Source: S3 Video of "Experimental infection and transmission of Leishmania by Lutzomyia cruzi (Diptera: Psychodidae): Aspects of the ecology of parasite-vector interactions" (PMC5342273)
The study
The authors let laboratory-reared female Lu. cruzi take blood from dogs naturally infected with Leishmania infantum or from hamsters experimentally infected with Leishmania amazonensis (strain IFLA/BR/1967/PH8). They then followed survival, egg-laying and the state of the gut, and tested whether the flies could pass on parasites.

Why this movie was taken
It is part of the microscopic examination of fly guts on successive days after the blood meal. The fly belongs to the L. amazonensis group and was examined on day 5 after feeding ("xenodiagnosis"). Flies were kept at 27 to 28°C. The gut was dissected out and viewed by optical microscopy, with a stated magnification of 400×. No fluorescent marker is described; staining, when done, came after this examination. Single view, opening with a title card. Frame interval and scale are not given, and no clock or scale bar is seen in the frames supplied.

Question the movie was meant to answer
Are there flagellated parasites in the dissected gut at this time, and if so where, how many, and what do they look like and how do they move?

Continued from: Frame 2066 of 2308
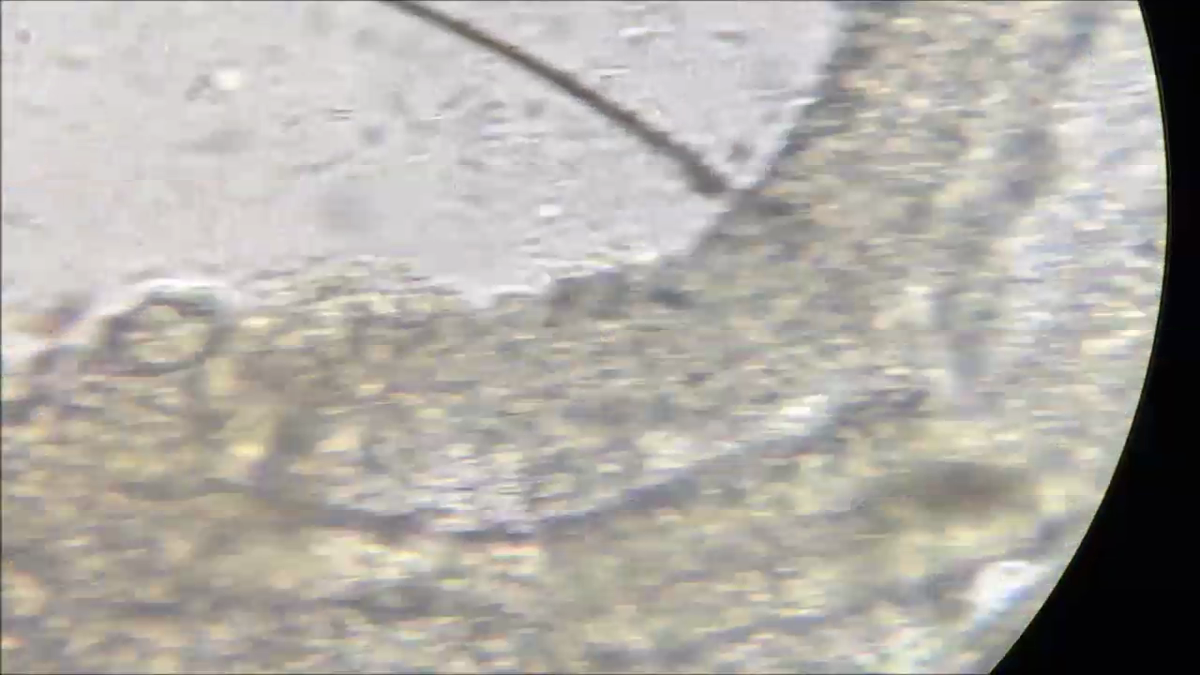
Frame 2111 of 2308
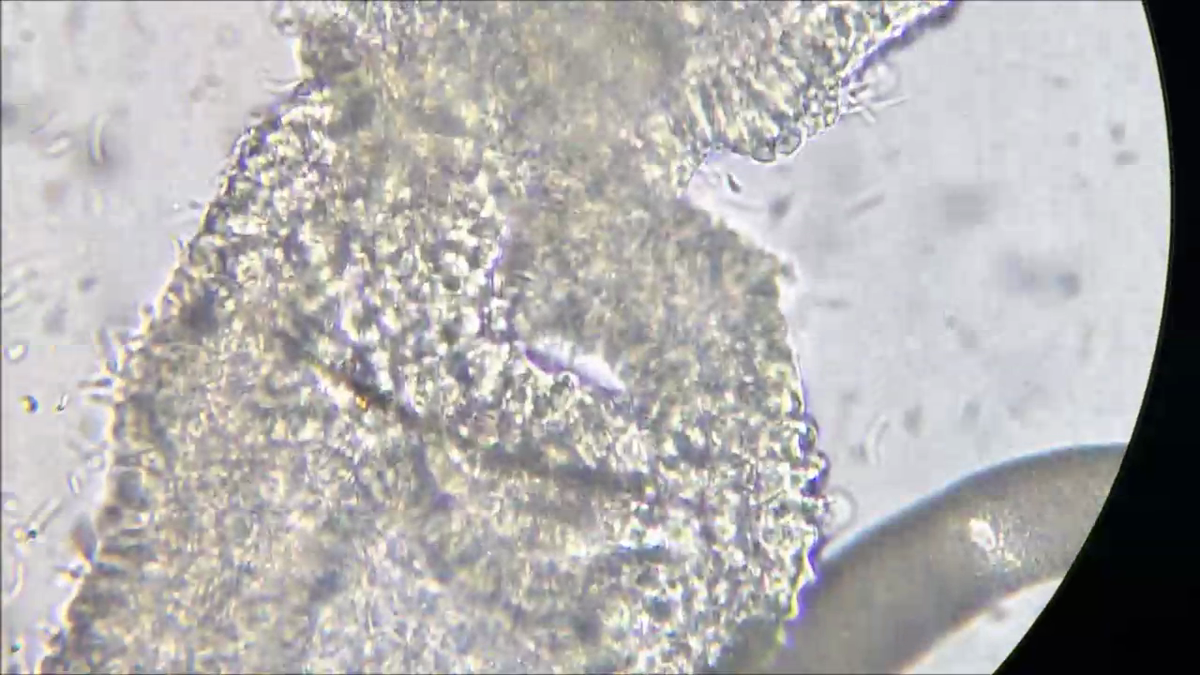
The slide travels along the passive midgut and returns to the parasite-packed lumen filmed at the start. The same pointed pale pocket lies between the same folds, beside the same pair of brown tubes, one with the same bright spot. The crowd can therefore be placed: it sits in the broad abdominal midgut, forward of the hollow where free parasites gathered and well forward of the pylorus. During a brief pause its fine texture reshuffles more than the neighbouring wall does, so the cells are probably still moving, although focus is poorer here.

The two thick, brown tubes are probably Malpighian tubules, lying forward along the midgut. Granules sharpen in one, possibly excretory concretions or cell inclusions, and neither visibly contracts.

Further forward the broad, cobbled epithelium ends at a ragged notch, where the gut narrows beside a clear slit. The notch could be a natural narrowing and the slit a dissection tear. Slender, sometimes bent cells, most likely promastigotes, lie in the fluid along both flanks here, whereas few are evident beyond the tubules. That distribution fits local leakage, but no cell is seen coming out.

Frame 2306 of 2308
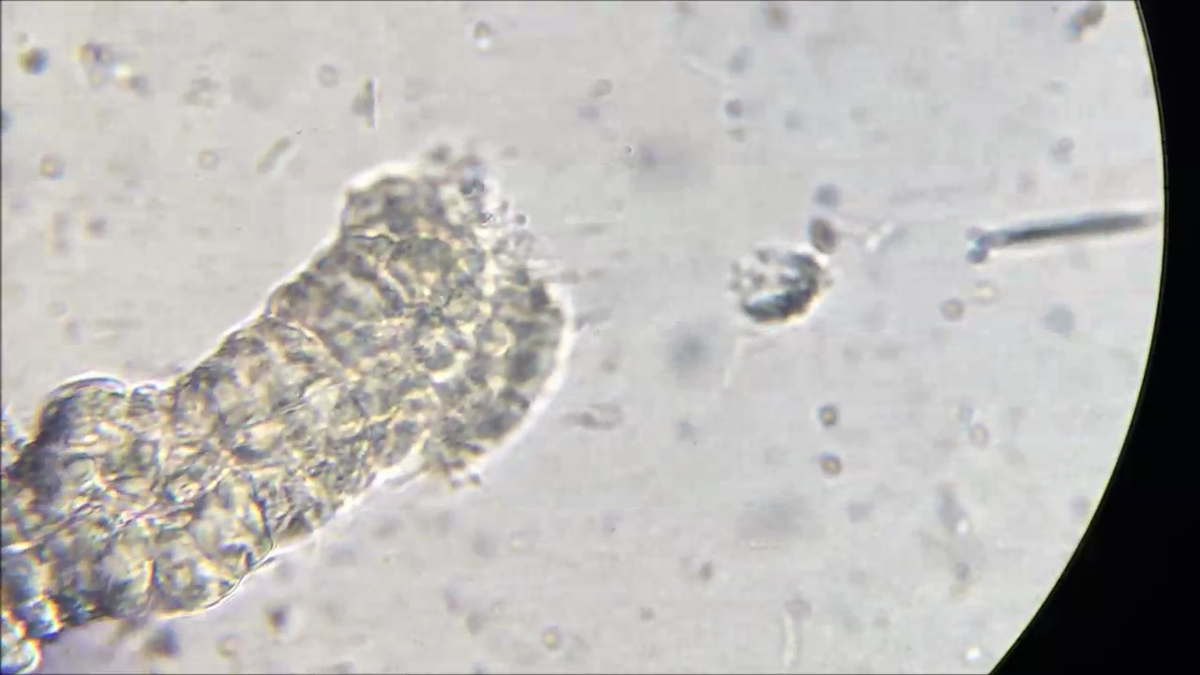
The sand fly's gut is now seen toward its front, and motile parasites cling to its outside. The broad midgut narrows into a slimmer tube, as the abdominal midgut does where it meets the thoracic midgut. Just past this narrowing, several slender cells, most likely promastigotes, fan out from one spot on the tube's outer wall; their free ends swing while their bases stay put. Others wriggle in the fluid of the notch and along the broad midgut's flank. A few more shift beside the pleated part of the tube. Cells on this outer, body-cavity side were probably released by dissection and then stuck by one end, perhaps the flagellum. Behind the narrowing, the edge of the packed pocket still reshuffles while the gut around it holds still.

The tube's pleats keep their spacing as the slide moves, so they are probably folds in a slack wall rather than contraction. Farther on, large, close-fitting epithelial cells show through the wall. The tube ends in a blunt, frayed rim with small rounded bodies and a detached clump nearby. This could be the cardia, around the stomodeal valve, or a cut end. The rim's projections hold still, so torn tissue fits better than attached, living parasites. No crowd is evident in the tube, so forward colonization and readiness for transmission remain unshown.

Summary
*Leishmania* promastigotes must outlast blood digestion and defecation in the sand fly midgut, multiply there and later move forward. On day 5 at 27 to 28°C, this fly's gut lumen held a dense crowd of slender cells, most likely *L. amazonensis* promastigotes. Their tangle reshuffled within a few frames while the wall folds beside it stayed almost unchanged (frames 356–916), so the cells, not peristalsis, drove the motion. Free cells nearby turned, bent and swam, probably after dissection released them.

After a cut at frame 921, cuticle, setae and a probable hindgut came into view, with no convincing parasites (921–1641). Ducts and tubules entering a bulb then marked the probable midgut–hindgut boundary (1846). Slender cells reappeared beside the posterior midgut (1941) and moved independently of fixed tissue, some in radiating clusters (2066). The recording then came back to the packed pocket of the opening view, in the broad abdominal midgut behind its narrowing (2111). The last stretch followed a slimmer tube, with a tuft of moving cells on its outer wall, to a frayed end where no crowd was evident (2306). No gut contraction was convincingly seen.

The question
The movie answers most of it. Motile, promastigote-like parasites are present: packed in a pocket of the abdominal midgut lumen (356–916, seen again before 2111) and free or stuck by one end outside the gut (356–916, 1941–2306). They are slender, straight or curved. They bend and turn, and some travel: one cell covered about three body lengths in some 80 frames (between 521 and 786). Numbers look high in the pocket, but cannot be counted.

Fine threads extend from several free cells between 521 and 786 and are probably flagella, but no beat is resolved, so "flagellated" still rests partly on shape, movement and the authors' label. The hindgut and pylorus show no moving crowd. None is evident at the probable anterior end either (2306), and metacyclics cannot be identified. No speed can be given, because frame interval and scale are unknown.

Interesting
1. Cells fan out from fixed points at the midgut edge and around a common centre in the fluid (1941–2066), and again on the slimmer tube's outer wall (2111–2306). Free clusters are probably rosettes; the tufts on the gut may be parasites stuck by one end or gathered at a tear. Confidence is high that cells are held at one end, moderate for rosettes, and low that the flagellum is the held end. High-speed phase contrast and flagellar antibody staining would tell.

2. The lumen crowd jostles without streaming (356–916). Crowding, a parasite-secreted gel or flagellar anchorage to epithelium could hold it in place. In other sand fly infections, late-stage parasites pack the anterior midgut in such a gel (PMC3533922); this crowd lies behind that region. Confidence is high for local movement, low for cause. Tracking sparse fluorescent parasites and electron microscopy of the wall would separate these.

3. The probable hindgut holds dark masses and a compact ball (1376–1846), while no compact blood mass is evident in the midgut. In the study's day-3 fly the gut still held a large, dark blood mass. Blood remnants may be awaiting defecation while parasites stay behind. Confidence is low, because dense tissue could look similar. Haem staining and parasite PCR on separated gut segments over successive days would test this, and would show whether parasites are also lost by that route.

